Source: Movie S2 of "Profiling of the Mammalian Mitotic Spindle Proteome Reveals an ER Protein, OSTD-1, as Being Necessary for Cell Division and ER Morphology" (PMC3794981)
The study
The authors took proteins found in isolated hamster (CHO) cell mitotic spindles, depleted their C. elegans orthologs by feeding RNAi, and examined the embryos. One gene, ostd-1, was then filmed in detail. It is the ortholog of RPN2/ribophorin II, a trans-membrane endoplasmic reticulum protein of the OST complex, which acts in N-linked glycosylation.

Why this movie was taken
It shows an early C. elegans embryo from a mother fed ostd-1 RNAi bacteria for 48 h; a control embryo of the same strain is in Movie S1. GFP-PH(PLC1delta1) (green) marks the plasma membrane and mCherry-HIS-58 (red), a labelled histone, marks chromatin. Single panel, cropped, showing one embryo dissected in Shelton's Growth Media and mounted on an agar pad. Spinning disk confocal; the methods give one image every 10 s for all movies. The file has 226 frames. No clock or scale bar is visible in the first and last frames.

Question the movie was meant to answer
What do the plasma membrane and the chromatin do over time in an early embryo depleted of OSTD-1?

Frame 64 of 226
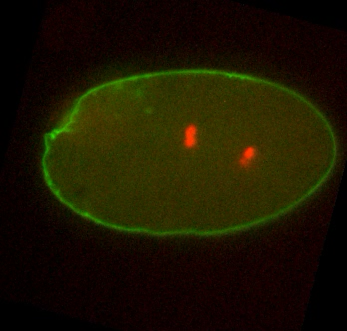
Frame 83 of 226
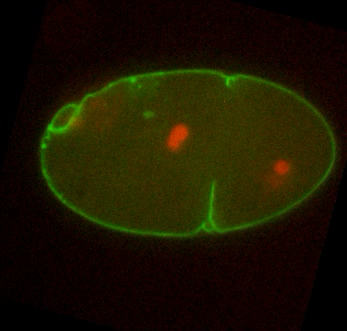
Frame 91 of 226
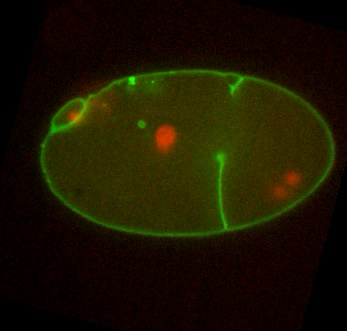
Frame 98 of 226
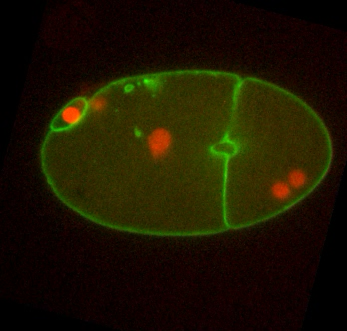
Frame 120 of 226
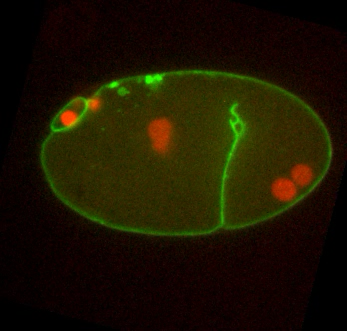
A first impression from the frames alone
Two-part chromatin sets at anaphase become paired nuclei, separate posteriorly but joined anteriorly. Frames: by 58 each anaphase set already has two lobes, before nuclei re-form. The posterior set becomes two separate round nuclei by 91-98; the anterior one stays a joined two-lobed mass. The posterior pair stays adjacent to the end. Established: parental genomes kept apart by persistent pronuclear envelopes can give two nuclei per cell. Inference: the separation was probably set before or at metaphase, perhaps by envelope or ER membrane left between the genomes, which would suit loss of an ER protein. The different outcome at the two poles needs explaining: focal angle, spacing, or later envelope fusion.

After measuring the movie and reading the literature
Some daughter cells rebuild two nuclei, not one
In one worm embryo depleted of the endoplasmic reticulum protein OSTD-1, the posterior end rebuilt two near-equal nuclei after the first division, before cytokinesis failed; that these hold the mother's and the father's chromosomes separately is likely but untested.

What is missing comes first. Nobody can tell from these files whether membrane lay between the two parental genomes, which nucleus holds whose chromosomes, or what the anterior mass looks like in depth. The explanation below is inference.

What is seen is solid for one embryo. A normal embryo rebuilds one round nucleus per daughter, as control S1 does. In this OSTD-1-depleted embryo, both chromosome sets are two-lobed within 30-60 s of anaphase. The posterior set becomes two touching nuclei, sharing the histone signal about 40:60 to 45:55, adjacent to the end. The sudden split at frames 86-92 is partly a refocus, since one lobe had been a blur beside the other. The anterior mass stays one oval or two-lobed outline, and two overlapping nuclei would look the same.

Spot counts in the next prophase never exceeded 6 in either posterior nucleus over 13 frames, but reached 9 and 8 in control nuclei and 7 in the anterior mass. This suits six chromosomes per posterior nucleus, but one plane gives only a lower bound.

The pattern repeats partly. S3 has a two-lobed anterior mass and S5 has two anterior nuclei, but their posterior nuclei look single in plane. Across these three embryos, 2 of 6 ends show two resolved nuclei, 2 only lobes and 2 one nucleus. No embryo shows a resolved pair at both ends. S7 and S10 have other multi-nucleate outcomes.

The paper shows this pair in Fig 3A i-j and puts the multi-nucleate state down to a failed furrow. Timing rules that out for this pair, which exists while the furrow is still closing. For small micronuclei in 11 of 14 embryos, citing the S5 embryo, it proposes failed karyomere fusion, which remains a strong rival here.

The nearest known result is the paired-nuclei phenotype, in which envelope left between parental genomes gives two nuclei per cell. Pairs in only one cell are known, and weak cortical pulling raises their number. Work on RIBO-1 saw similar-sized adjacent nuclei and blamed cytokinesis and missegregation.

I rate parental paired nuclei at about even odds in this embryo, with failed karyomere fusion next. What is new is small: in one ostd-1 embryo, paired nuclei precede cytokinesis failure and trace back to lobed anaphase sets. Filming lamin and a membrane marker from pronuclear meeting to telophase, in depth, would decide it.

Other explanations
1. Incomplete karyomere fusion, the paper's account (about 40%). For: S7 has many small nuclei; the paper counts small micronuclei in 11/14 embryos and cites Fig 3B j, a two-plus-one pattern like this case; S5 at 106 shows two, then one in plane at 120, which could be late fusion or focus. Against: here there are exactly two, near equal, lobed since anaphase.
2. Chromosome missegregation as in RIBO-1 and OSTD-1 depletion (about 5%). For: trailing DNA reported. Against: no bridge seen at 45-62; posterior nuclei near equal.
3. Cytokinesis failure as source of this pair (below 2%). Against: the pair is resolved at 91-98 while the furrow is still closing; regression comes later.
4. Ordinary parental compartments within one nucleus, or focus effect (about 3% for the posterior pair; 40% or more for the joined anterior shape).

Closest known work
Nearest: PMC7544505 (passages opened): a retained envelope after PLK-1 or lamin defects keeps parental chromosomes as two masses per pole and two nuclei per cell. Same form; different gene, with envelope markers. It cites earlier cases (Audhya 2007, Galy 2008, Golden 2009, Gorjanacz and Mattaj 2009, Bahmanyar 2014, Rahman 2015, Martino 2017), not opened.
PMC8956289 (passages opened): weak cortical pulling increases paired nuclei in lamin-mutant embryos; single-paired embryos occur (9% in that allele alone).
PMC3653792 (passages opened): RIBO-1 depletion gives adjacent similar-sized nuclei and micronuclei; an ostd-1 example ends with two nuclei and two micronuclei after trailing DNA. Same complex, different explanation.
PMC10488725 and PMC10355831: abstracts only.
Left as new: only that one ostd-1 embryo, here, has a nuclear pair that precedes furrow regression and is two-lobed from anaphase.

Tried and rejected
My first report said both S5 anaphase sets were lobed and would give pairs; a check does not support this for the posterior set (AR 1.3-1.7, dip at most 0.09, then one round nucleus), so it is withdrawn. S5 anterior AR values after frame 93 may include the aster and are not used. First dip measure ran past the object and gave dips up to 0.9 in control; replaced in a check. Two-disc segmentation of pronuclei merged them; replaced in a check, where the posterior trace is still contaminated by chromosomes. Staggered pronuclear breakdown as the cause: also present in control. Spot counts use one untuned threshold and one plane, so are lower bounds.

